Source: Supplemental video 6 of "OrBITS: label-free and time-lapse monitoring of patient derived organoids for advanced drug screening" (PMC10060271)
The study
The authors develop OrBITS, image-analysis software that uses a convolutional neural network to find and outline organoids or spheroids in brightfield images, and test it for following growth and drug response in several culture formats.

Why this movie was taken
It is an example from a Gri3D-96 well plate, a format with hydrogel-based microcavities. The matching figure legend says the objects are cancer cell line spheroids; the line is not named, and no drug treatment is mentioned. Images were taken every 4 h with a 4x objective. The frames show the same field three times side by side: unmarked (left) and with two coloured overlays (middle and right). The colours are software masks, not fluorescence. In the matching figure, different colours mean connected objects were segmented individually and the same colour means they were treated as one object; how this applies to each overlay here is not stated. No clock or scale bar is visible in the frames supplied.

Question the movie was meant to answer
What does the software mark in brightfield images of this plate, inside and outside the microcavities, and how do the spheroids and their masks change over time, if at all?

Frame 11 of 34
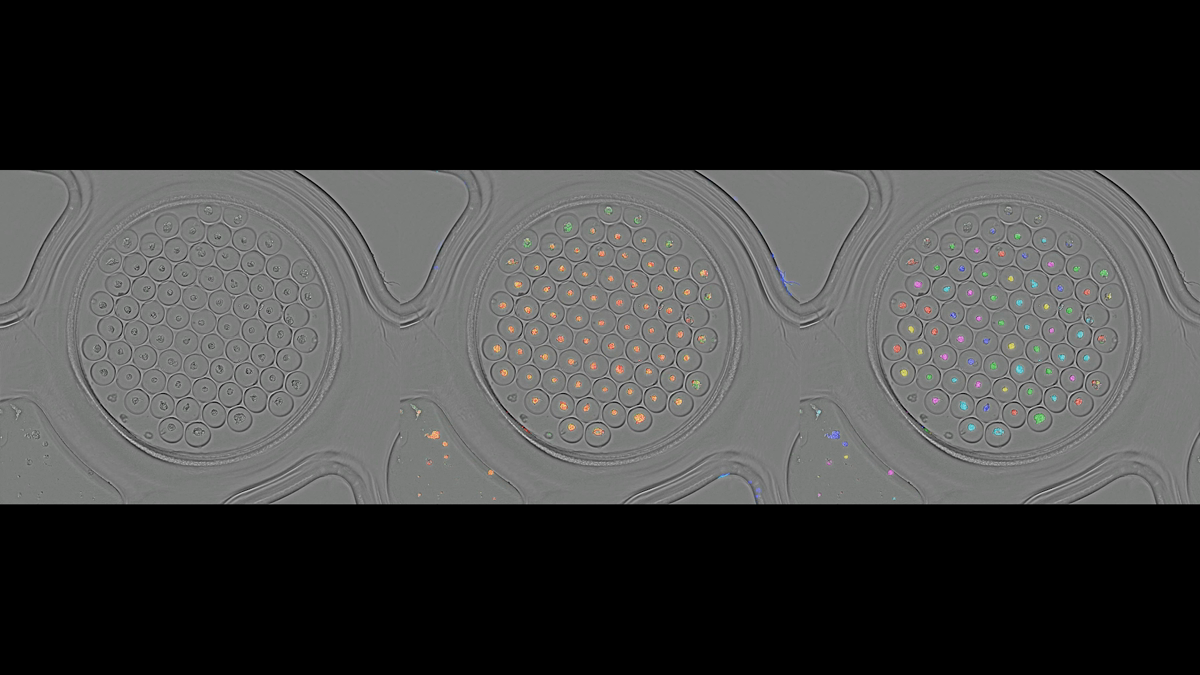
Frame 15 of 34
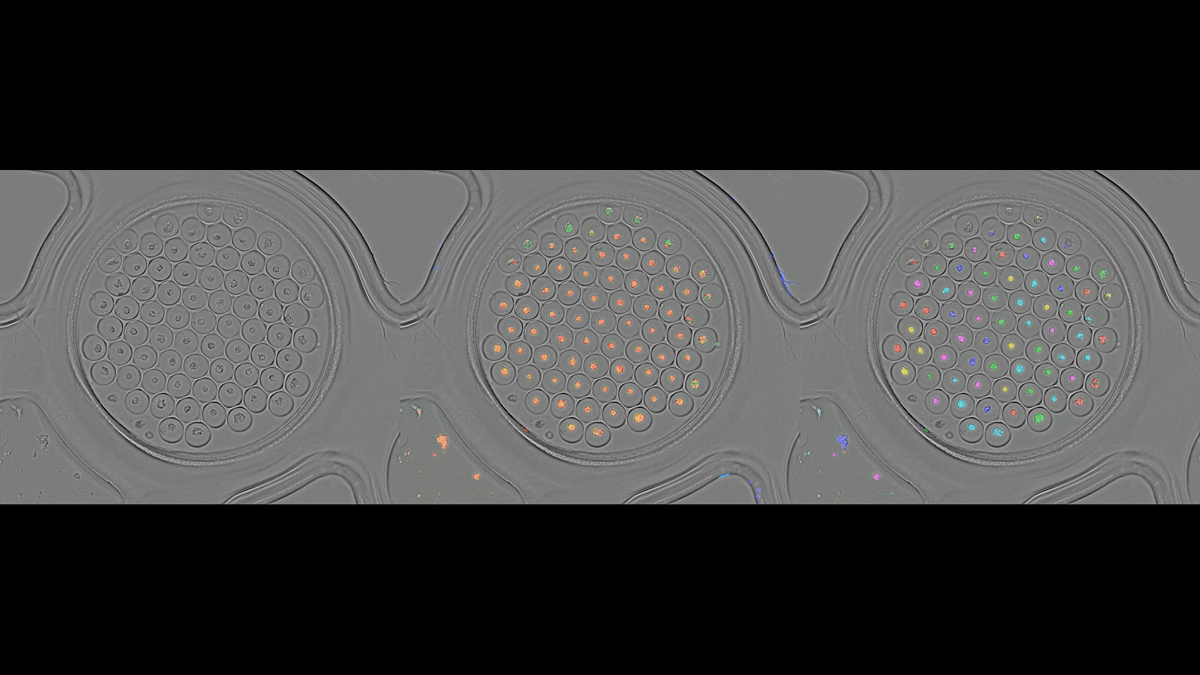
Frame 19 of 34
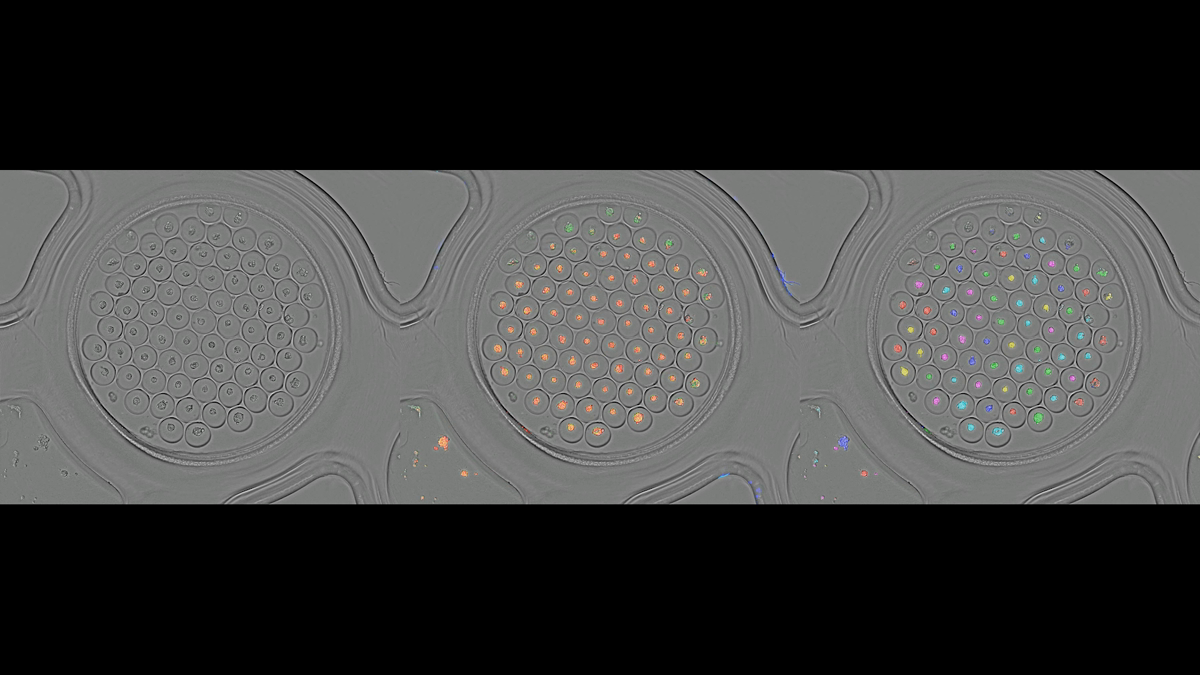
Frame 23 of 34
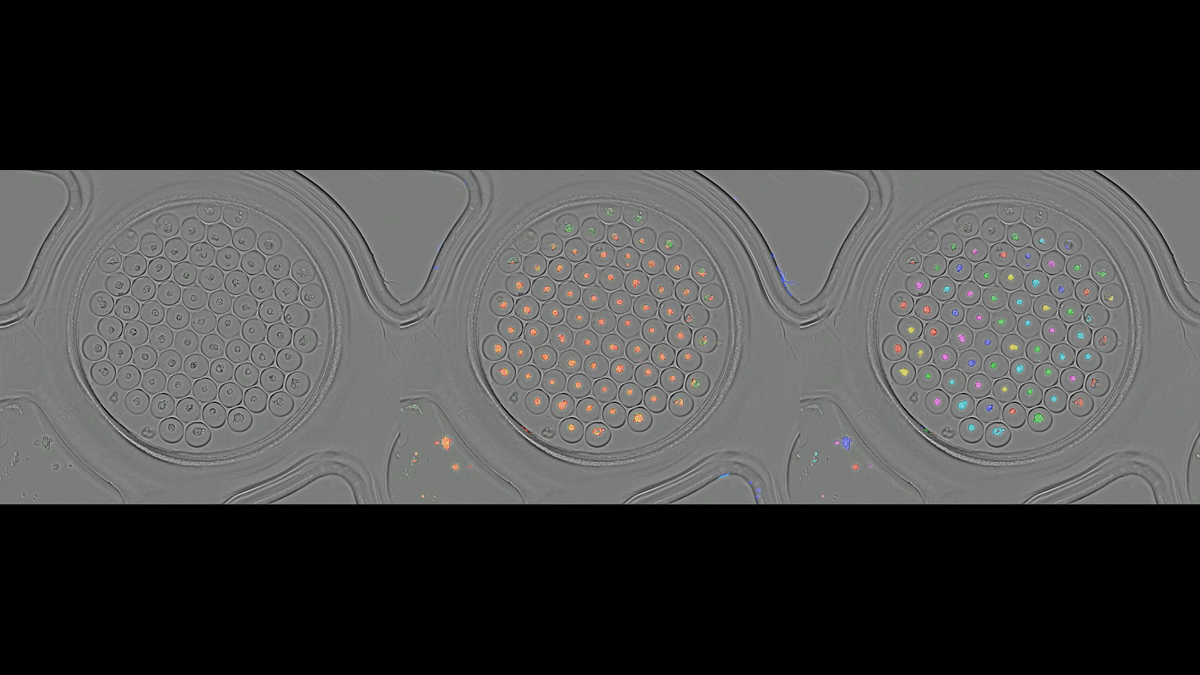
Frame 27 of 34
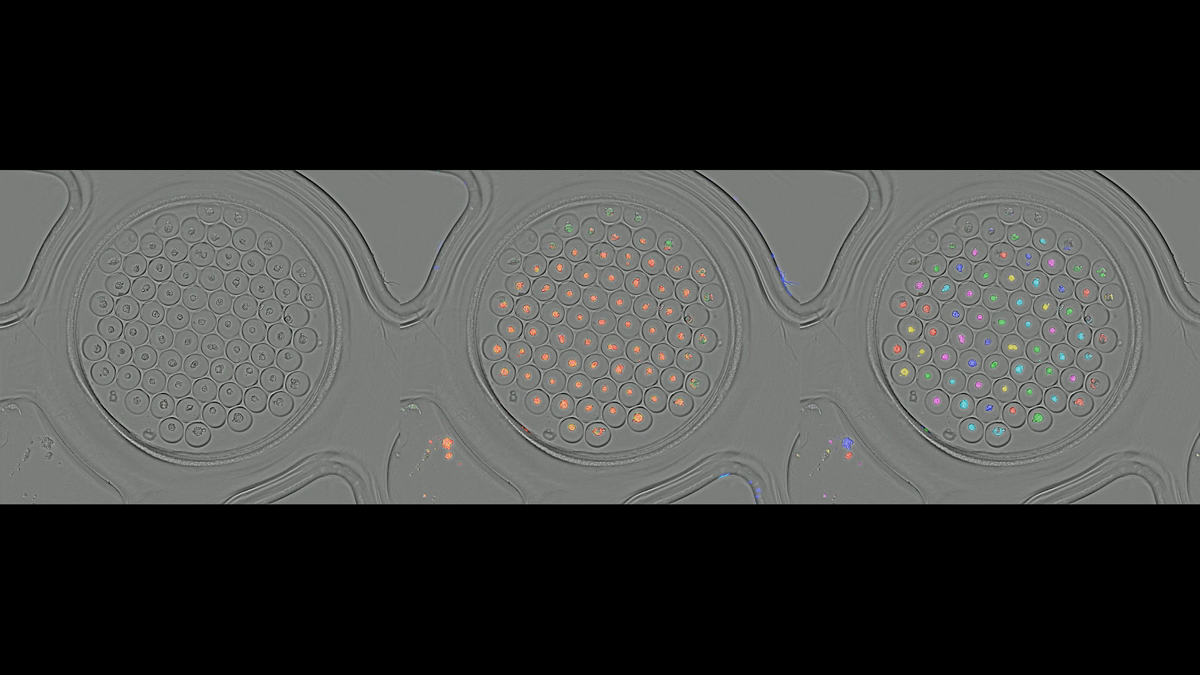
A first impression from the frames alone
A clump stays at the border, then detaches and travels along a curved path to a nearly stationary larger clump, with a companion trailing. Seen: the border clump barely moves through about frame 11. From frame 13 it leaves the border, at first not aimed at the largest clump, then turns toward it and touches it by about frame 29 to 31. The largest clump hardly moves. The step size is uneven: large early steps, a slower one around frames 21 to 23, another large one by frame 25, then slowing near contact. The companion follows behind. Inference: a delayed start, a turn and an almost fixed target do not suit uniform medium drift, and unequal steps suit intermittent traction, tether contraction or release of an attachment. Established: cell bridges can pull small melanoma aggregates into larger ones in Matrigel (PMC5338862), but whether this material sits on gel, plastic or bare floor is not stated. Settling toward a low point remains possible, although it does not easily explain the wait.

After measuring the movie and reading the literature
Loose clumps gather beside the microcavity well
In a space next to the microcavity array of one well, one cell clump waits at the wall, then moves in uneven steps to a larger clump and touches it, while another clump with small pieces arrives from the other side; what moves them was not tested, and shared passive gathering is only the likeliest guess.

The cause is untested: no beads, fixed clumps, inhibitors or short intervals exist here, and no second Gri3D movie.

What is seen is one event. In the unmarked panel a clump at the compartment wall barely moves from frame 7 to 11, leaves by frame 13, travels 43 px net along a bent path and touches a larger clump around frame 29. Its headings are 38-72 degrees off the larger clump at first and 10-25 degrees in frames 17-25. Drift after frame 3 is below half a pixel. Files come in near-identical pairs, so about ten real intervals carry the story.

Two points change the picture. The larger clump was not fixed until about frame 15-17; it shifted and absorbed neighbours before that. And others converge too: of 46 steps of 2 px or more among nine objects seeded by eye, 33 point within 45 degrees of the final site and 3 point away.

Is there a shared driver? On the left, a clump and two small pieces advance at 7.5-10 px per step despite a three- to five-fold difference in signal area, agreeing in 9 of 9 pair-intervals. Overall, 14 of 43 neighbour pair-intervals agree, against 6.7 when intervals are shuffled. That suits patchy passive transport, but also a linked chain. Several results go against it. The border clump and its companion agree in only 3 of 10 intervals and not at departure; a speck beside the left clump agrees in 0 of 4; two specks stay nearly still 25-26 px from a tail piece moving 8-10 px; and the two sides are out of phase. I therefore hold passive gathering at about 45%, active migration at 30% and bridges or strands at 12%. Neither intermittent traction nor tether contraction is supported: no strand is visible, though a thin one would not show.

Movies 4 and 7 gave 0 of 2 similar journeys, with a tracker limited to short steps. Objects merge visibly in movies 1 and 7.

The source supplement says spheroids of some lines 'migrate towards each other and merge together', and Fig. 8B displays the merged clump without comment. Directed aggregation is published in gels, and PMC4607978 calls contact in liquid culture passive. What is left as new is a single tracked instance outside the cavities, of little weight alone.

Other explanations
1. Active movement of clumps toward each other, about 30%. For: the supplement defines 'merge' lines as spheroids that migrate towards each other; late headings are 10-25 degrees off the largest clump; weak neighbour agreement on the right (3 of 10). Against: line unnamed; early headings 38-72 degrees off; small pieces keep pace with the left clump.
2. Cell bridge, tether or linked strand, about 12%. For: uneven steps, and the left train moving as a unit (9 of 9). Against: no strand is seen at this resolution, which would not show a thin one (a check images); border clump and companion are not coupled at departure.
3. Other or mixed, about 13%.
4. Uniform drift or stage shift: excluded by registration and by specks left behind.
5. Mask artefact: excluded, seen in the unmarked panel.
6. Pull to the big clump versus to a fixed place: not separable. Angles to the clump and to (46,445) differ by 0-13 degrees late. One other clump (steps from f9, f11, f13) heads 86, 52, 5 degrees off the largest clump and 51, 19, 17 off the final site, but a smaller clump already sat there.

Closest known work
Nearest: PMC10060271 (source; opened): same movie and group; Table S3 states that some lines' spheroids migrate toward each other and merge, for 384-well plates. Left as new: only one tracked instance outside Gri3D microcavities, with its wait, turn and speeds; no cause.
PMC4607978 (opened passages): PC3 clusters in BME gel move together, modelled by chemotaxis; sets liquid culture apart as passive contact.
PMC10483614 (opened passages): directed cluster migration in Matrigel with actin-rich protrusions and inhibitors; here no gel is stated and no protrusion is seen.
PMC5338862 (opened passages): melanoma aggregates in Matrigel joined by contracting cell cables; none seen here.
PMC7787963 (opened passages): fibroblast motility and aggregation on agar or poly-HEMA; single cells over hours.

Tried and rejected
A single convergence point was unstable across subsets (50.8,463.5; 43.9,457.6; 44.7,480.3). Step-size synchrony did not support one common jolt (r = 0.40, -0.59, -0.17). My earlier draft cited only the 3 parallel intervals of clump and companion; the full count is 3 of 10, so size-independent transport is no longer claimed for them. Spheroids in cavities show mean shifts of at most about 0.6 px from f5 on, weak evidence against flow because cavities confine them and some detected circles were false. Automatic segmentation merged neighbours, so seeds were placed by eye. No source for cavity size or floor was found, so speeds stay in pixels.

